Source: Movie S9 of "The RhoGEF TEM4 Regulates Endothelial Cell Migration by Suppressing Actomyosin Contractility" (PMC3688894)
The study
The authors deplete TEM4, an activator of Rho family GTPases, or RhoC by shRNA in human umbilical vein endothelial cells (HUVECs), and examine migration, the actin cytoskeleton, cell-substrate adhesions and myosin contractility.

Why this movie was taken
It is the drug-only control for an experiment in which TEM4-depleted cells are treated with Y-27632, an inhibitor of Rho-associated kinase (ROCK), an upstream regulator of myosin contractility. The cells here are control HUVECs (probably expressing the non-specific shRNA), sparsely plated on gelatin and pretreated with 10 µM Y-27632 for 30 min. Single panel, transmitted light, no fluorescent marker shown (caption says bright field; methods say 20× phase). The caption gives 3 h of recording at 5 min per frame, played at 5 frames per second; the file has only 16 frames, so the real interval between them and the span covered are unsure. No clock is printed. Scale bar 10 µm according to the caption.

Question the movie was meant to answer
How do individual control cells move over the substrate, and what do their shape and edges do, in the presence of the ROCK inhibitor?

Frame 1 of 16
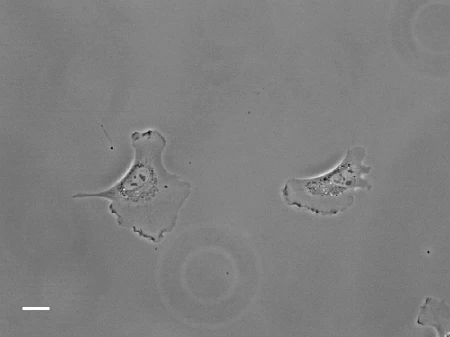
These are isolated endothelial cells crawling on gelatin, and each must pull itself along without neighbours to guide it. Normally, Rac-driven actin polymerisation pushes a thin lamellipodium forward, integrin adhesions anchor it, and RhoA–ROCK signalling activates myosin II, which tensions the cell and helps release the rear. Y-27632 has been blocking ROCK for about 30 minutes, so the movie tests how control cells protrude, hold their shape and retract with that contractile input reduced; other kinases, such as MLCK, can still activate some myosin.

Both complete cells are well spread and still protrusive. One extends a broad, thin lamella from its nucleus and granule-rich centre, plus a smaller lobe on the opposite side and a narrow, tapering process that is probably a poorly retracted tail. The other is crescent-shaped, with a lamella along its convex side and a smooth concave edge opposite; its nucleus sits toward a lobed, ragged end. Dark, irregular rims on the lamellae suggest ruffles, where upfolded membrane thickens the edge, so the cells probably still assemble actin there. The smooth concave edges suggest that some tension remains between anchored points. A single frame cannot show which edges are advancing, and without an untreated cell here, none of these shapes can be assigned to the drug.

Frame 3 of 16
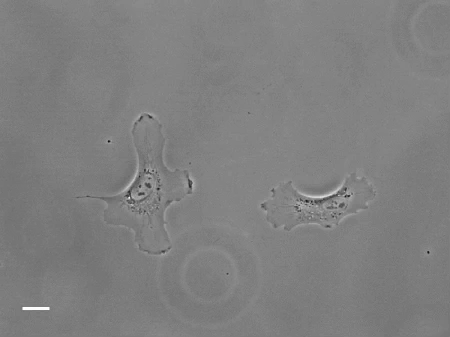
Both cells are spreading in competing directions, so protrusion continues under ROCK inhibition but is not concentrated along one broad front. In the left-hand cell, the wide lamella has broken up: its flank withdrew into a deep notch between two lobes, while the opposite lobe lengthened, leaving three protrusions plus the tail. The tail thinned but its tip barely moved, supporting the idea of a rear that stays anchored.

The crescent cell turned its ragged, nucleus-side end into a ruffling lamella, then fanned out at both ends as its convex front narrowed. Its nucleus and concave edge nevertheless shifted toward the convex side, by roughly one scale bar for the nucleus, so the body can still move and pull up a rear edge. Residual myosin activity, perhaps through MLCK, or membrane tension could do this. Weaker contractile coupling may let Rac-driven protrusions persist independently, but untreated control cells filmed in the same study also become multi-lobed at times, so the drug need not be the cause.

A third cell, at the field edge, retracted fastest: its spread lobe collapsed to a thin thread with a dense bead at its tip, then left view. Tail withdrawal by beading therefore works here despite the inhibitor.

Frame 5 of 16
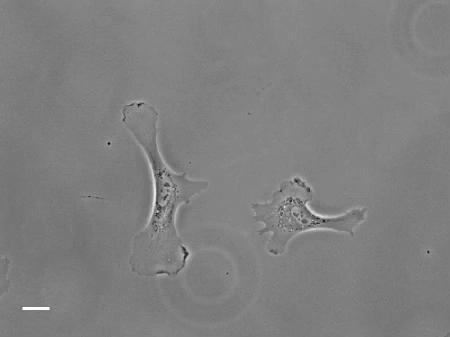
The left-hand cell has solved its anchored-tail problem by breaking it rather than releasing it. The tail stretched as the body moved away, then parted, leaving a stationary strand on the gelatin while the flank sprang into a smooth arc. Adhesion at the tail tip evidently outlasted the thin link to the body, supporting the earlier reading of a poorly released rear; weak ROCK-driven retraction probably contributes, though untreated cells can also shed tails. The nucleus shifted nearly one scale bar away from the strand and narrowed as the cell stretched between its two ruffling end lobes. The side lobe tapered to a point and lost its ruffle.

The crescent cell repolarised: a small ruffle appeared on its former concave rear, then grew into a lamella. Its nucleus moved over one scale bar toward the opposite end, while the old nucleus-side end narrowed into a tail. Protrusion sites, presumably Rac-driven, therefore remain easily switched, and enough traction persists to move the nucleus.

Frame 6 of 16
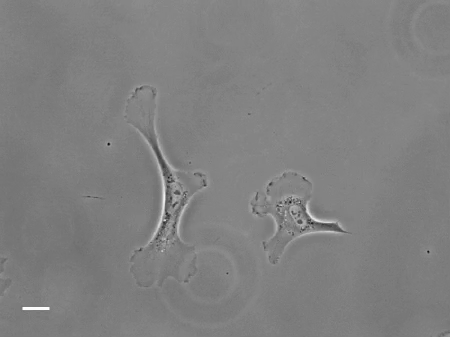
Rear release still works in these cells: the crescent cell's new tail lost its fanned tip, tapered to a point and drew in by about half a scale bar, while its nucleus shifted slightly the other way. Unlike the left-hand cell's tail, which broke, this one shortened without a visible remnant. ROCK inhibition therefore does not abolish retraction; residual myosin activity, elastic recoil or adhesion turnover could each drive it.

At its opposite end, the lamella on the former concave rear broadened into a smooth fan. The spiky margin beside it became a small ruffling lobe, separated from the lower lobe by a smooth inward arc, probably tensioned between adhesion sites.

The left-hand cell keeps stretching between two advancing ends, thinning its upper neck. Its pointed side lobe has regained a ruffled tip, so that site was only paused, and the nucleus moved slightly toward it. Three protrusions still compete, consistent with weak long-range coordination of presumably Rac-driven actin assembly.

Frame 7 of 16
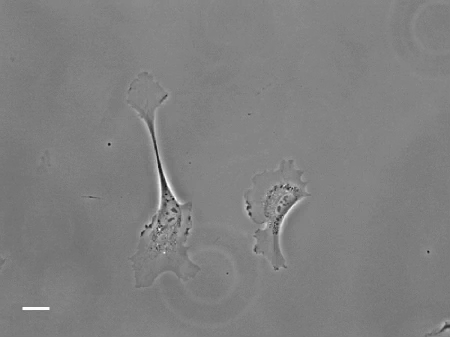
The crescent cell has completed its rear release. Its remaining tail, about two scale bars long, has collapsed into a smooth concave edge with no visible remnant, and its nucleus has shifted more than half a scale bar toward the opposite lamella. Once the tip adhesion failed, stored tension probably recoiled the tail, helped by residual myosin. On the leading side, the upper fan and the small ruffling lobe now form one broad lamella, so separate protrusions can still merge into a common front. Its scalloped margin suggests uneven local extension and withdrawal.

The left-hand cell's body is moving toward its lower end, its nucleus by nearly one scale bar, while the upper lamella advances the other way and draws the neck into a thin strand. The end lobes are thus still poorly coordinated. The side lobe has withdrawn, so its recovery was temporary, and ruffles now line both flanks beside the nucleus, including the previously smooth one. Protrusion, presumably Rac-driven, can evidently restart along a quiet side.

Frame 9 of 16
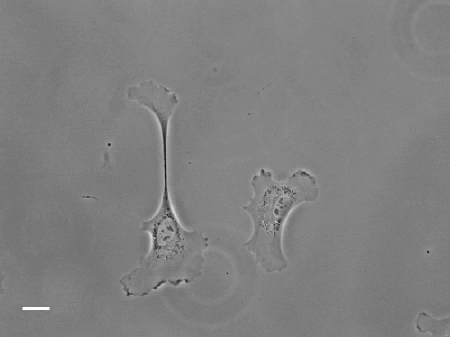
The left-hand cell is settling its tug-of-war in favour of the lower end. There the lamella first narrowed to two lobes either side of a deep arc, then refilled that gap with one broad, ruffling front, while the nucleus moved another three-quarters of a scale bar the same way. The upper lamella has stopped advancing and slipped back slightly, and the neck is now a straight thread, probably pulled taut between the two ends. A small ruffling fan sprouted along the upper neck and vanished, so even the stalk can briefly protrude. The upper end is becoming a tail, yet its fan persists and still holds.

The crescent cell spreads without travelling: its nucleus hardly moved. Its leading lamella filled the last notch to form a single front, which then withdrew into concave arcs between pointed tips, while a ruffling lobe grew beside the former rear. Merged fronts are thus short-lived, probably because presumably Rac-driven protrusion lacks a stable polarity, though withdrawal between likely adhesion points shows that retraction remains.

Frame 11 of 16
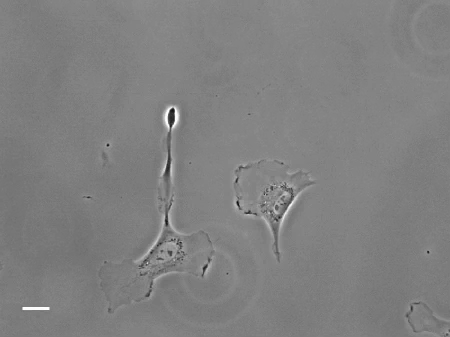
The left-hand cell's upper end has lost its hold and become a retracting tail. Its fan crumpled in place, then rounded into a thick, halo-rimmed knob and drew in by nearly one scale bar, so adhesions probably failed before the stored tension, perhaps with residual myosin, pulled it in. A ruffled sheet along the stalk meanwhile advanced roughly two scale bars toward the body. The stalk can thus protrude locally, probably carrying tail membrane and cytoplasm inward, although a spreading wave of actin assembly could look similar. The lower end won, but not as one front: its middle withdrew into a smooth arc, leaving two opposed lobes. The nucleus moved about three-quarters of a scale bar, then slowed rather than stopped as the lobes came to pull in opposite directions.

The crescent cell has repolarised with little nuclear movement. One pointed upper tip grew into a broad ruffling fan, while the other upper lobe shrank to a spike and the lower lobe narrowed to a tail. A smooth, probably tensioned rear arc links those two ends, so a clear front and rear can form under ROCK inhibition.

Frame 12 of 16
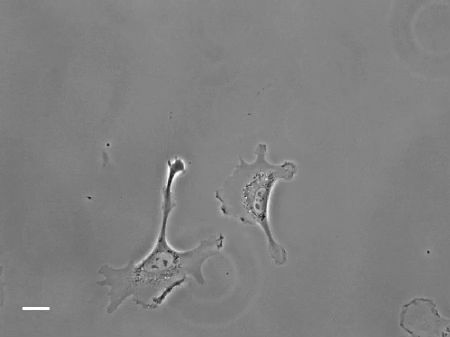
The left-hand cell's rear is recoiling, showing that substantial force can still pull in a long tail under ROCK inhibition. Its tip travelled nearly two scale bars toward the body, about twice the previous interval's retraction, leaving only tiny specks where the knob had been. Stored tension released by lost adhesion probably drives this, with residual myosin. The sheet along the stalk shrank to slight bulges, so its advance was transient. At the opposite side, a ruffling lamella refilled the smooth arc and the nucleus moved again, by nearly half a scale bar. One lateral lobe withdrew into arcs between pointed tips. The other hollowed into a deep arc, leaving a narrow arm whose ruffled tip advanced about half a scale bar toward the crescent cell, so retraction and extension ran side by side in one lobe.

The crescent cell turned its new polarity into travel: its front advanced on one flank, its rear arc followed and its nucleus moved about 0.8 scale bar. Yet its upper front broke into projections separated by arcs, and both rear corners spread into small lobes, one clearly ruffled. Protrusion, presumably Rac-driven, is therefore still poorly excluded from the rear, even during productive movement.

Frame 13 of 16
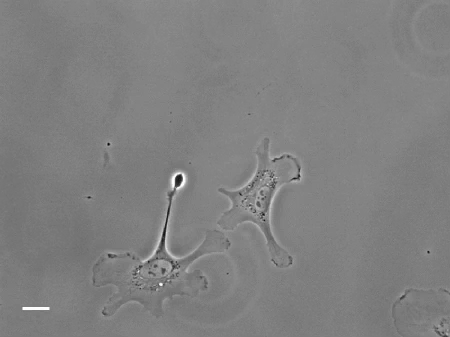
The left-hand cell's recoil has slowed sharply: its tail tip moved just over half a scale bar, against nearly two before, and about half of that matched the body's own advance. The tail end has condensed again into a compact, strongly haloed knob on a thinner stalk, so membrane and cytoplasm have probably gathered into a thick bead. The stalk is still straight and thin, so it may remain under tension with the bead briefly held by the gelatin; a tail that has spent its tension would also slow. The nucleus moved about a third of a scale bar away from it. The heavily ruffled front has dissolved into lobes separated by arcs, while both flanks rebuilt lamellae.

The crescent cell lost its new polarity. Its leading sheet collapsed into deep arcs between narrow arms, its nucleus barely moved, and a former rear corner grew into its most strongly ruffled fan. Retraction thus removes sheet between probable anchor points, while presumably Rac-driven protrusion restarts elsewhere. The two cells' lobes now nearly meet, but contact is not clear. A third cell, already edging into the field, now pushes in behind one broad lamella, so not every cell is multi-lobed at this moment.

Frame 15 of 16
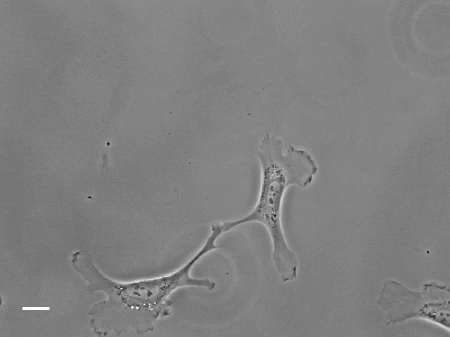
The left-hand cell has finished releasing its rear: the beaded tail shortened by nearly two scale bars to a spike, then merged into a smooth, probably tensioned edge. The tip withdrew about four scale bars in all, of which the body's own advance accounts for about one. The recoil thus came as a fast pull, a pause and a second fast pull, as if a lingering adhesion had held it. Fast retraction therefore still works under ROCK inhibition, by recoil, residual myosin or both.

The two cells have now met tip to tip. Their blunt lobes narrowed into taut strands while the nuclei moved apart, by about one scale bar in the left-hand cell and half in its neighbour, yet the junction held. VE-cadherin may link them, although the tips could simply be anchored to the gelatin side by side.

Both cells protrude most broadly away from the contact, which fits contact inhibition of locomotion, though some of those lobes existed beforehand. In the left-hand cell, a strong ruffle preceded the new lower lamella, and the several new phase-bright vesicles at its base are probably macropinosomes. The third cell's front has become notched too, so a single broad lamella did not last there either.

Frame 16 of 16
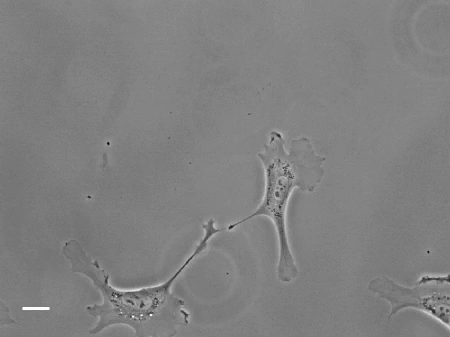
The two cells are pulling apart, so their contact has not matured into a stable junction. Their strands have thinned, and the crescent cell's tip has drawn back by about 0.4 scale bar into a dense bead, leaving only a faint thread between them. The left-hand cell's tip stays near its old site, splayed into spikes, which favours anchorage to gelatin; a membrane tether or a few cadherin bonds could form the thread. Both nuclei again moved away from the contact, by about 0.4 scale bar.

The crescent cell's ruffled fan flattened into a wider, advancing sheet and its other upper lobe regained a ruffle, while its opposite lobe narrowed into a still-anchored tail. The left-hand cell withdrew its side arm, and a ruffling lamella now spreads there; fewer phase-bright vesicles fit macropinosomes shrinking or fusing.

Throughout, these ROCK-inhibited control cells protruded, moved and retracted, but switched fronts often and stretched into long tails. Untreated control cells filmed in the same study also switch fronts, bead their tails and draw out strands between parting neighbours, so none of these behaviours can be credited to the drug from this movie alone.

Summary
Endothelial cells crawl by coupling Rac-driven lamellipodia and integrin adhesions to myosin-powered retraction. With ROCK inhibited, these cells kept crawling, but loosely coordinated. The 16 frames probably span about 75 min: the study's other crawling movies hold one frame per 5 min, and nuclei here move about 0.4 scale bar per frame, much as in untreated cells (0.3–0.4). The captioned 3 h would then be only partly included.

The left-hand cell split its broad lamella into competing lobes by frame 3 and broke off an anchored tail by frame 5. It stretched between two ends through frame 9. Its upper end crumpled in frame 10 and beaded by frame 11; the tail then recoiled in two fast pulls (frames 11–12 and 13–14) with a pause between. Its nucleus moved about 4.6 scale bars overall, mostly one way.

The crescent cell repolarised by frame 5, pulled in its tail by frame 7, then repeatedly swapped fronts. Its nucleus ended about 2.3 bars from its start after a less direct path. The cells' lobes nearly met in frame 13 and touched by frame 14; by frame 16 only a faint thread joined them.

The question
The movie answers this clearly as description. ROCK-inhibited control cells move, ruffle and advance lamellae (frames 1, 9, 16), carry several lobes separated by concave arcs (frames 6, 13), and stretch long, thin tails (frames 9, 13). Tails can break (frame 5) or retract fully (frames 7, 11–15). Fronts appear, merge and collapse within a few frames, so polarity is often short-lived, although one cell still travelled fairly directly (net over path about 0.75, against 0.4 in its neighbour).

The drug's effect is answered only partly. Two untreated control cells from the study's Movie S1, followed for as many frames, covered similar path lengths with directness of about 0.1 and 0.5, and untreated cells there also switch fronts, grow several lobes, bead their tails and draw out strands between neighbours. Two cells per condition cannot separate a drug effect from cell-to-cell variation. There is no marker for myosin, Rac or adhesions. In another cell type, monocytes, Y-27632 lengthens trailing ends without slowing migration [PMC4848558]. Absolute speeds are uncertain, as the scale bar looks short for HUVEC nuclei.

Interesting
1. A long tail retracts quickly despite the inhibitor, after its fan crumples and beads (frames 10–15), in two fast steps with a pause. This could mean elastic recoil as successive adhesions fail, or ROCK-independent myosin, for example through MLCK. I am sure of the retraction, not its cause. Test: add blebbistatin or an MLCK inhibitor, image phospho-myosin and paxillin, and cut tails by laser to measure recoil.

2. The left-hand cell's stalk grew ruffled fans that vanished or shifted toward the body (frames 8–12). Actin assembly could be travelling as a wave, or tail cytoplasm could be flowing inward. Confidence is low at this sampling. Test: image LifeAct and a membrane marker every few seconds, with a Rac biosensor.

3. The cells moved apart after their tips met, leaving a faint thread (frames 14–16). This could be contact inhibition of locomotion with weak cadherin adhesion, or a chance encounter of two anchored tips. Untreated cells in Movie S1 part through similar strands, so it need not depend on the drug. Confidence is low from one event. Test: image tagged VE-cadherin over many collisions, with and without Y-27632 and a VE-cadherin-blocking antibody.

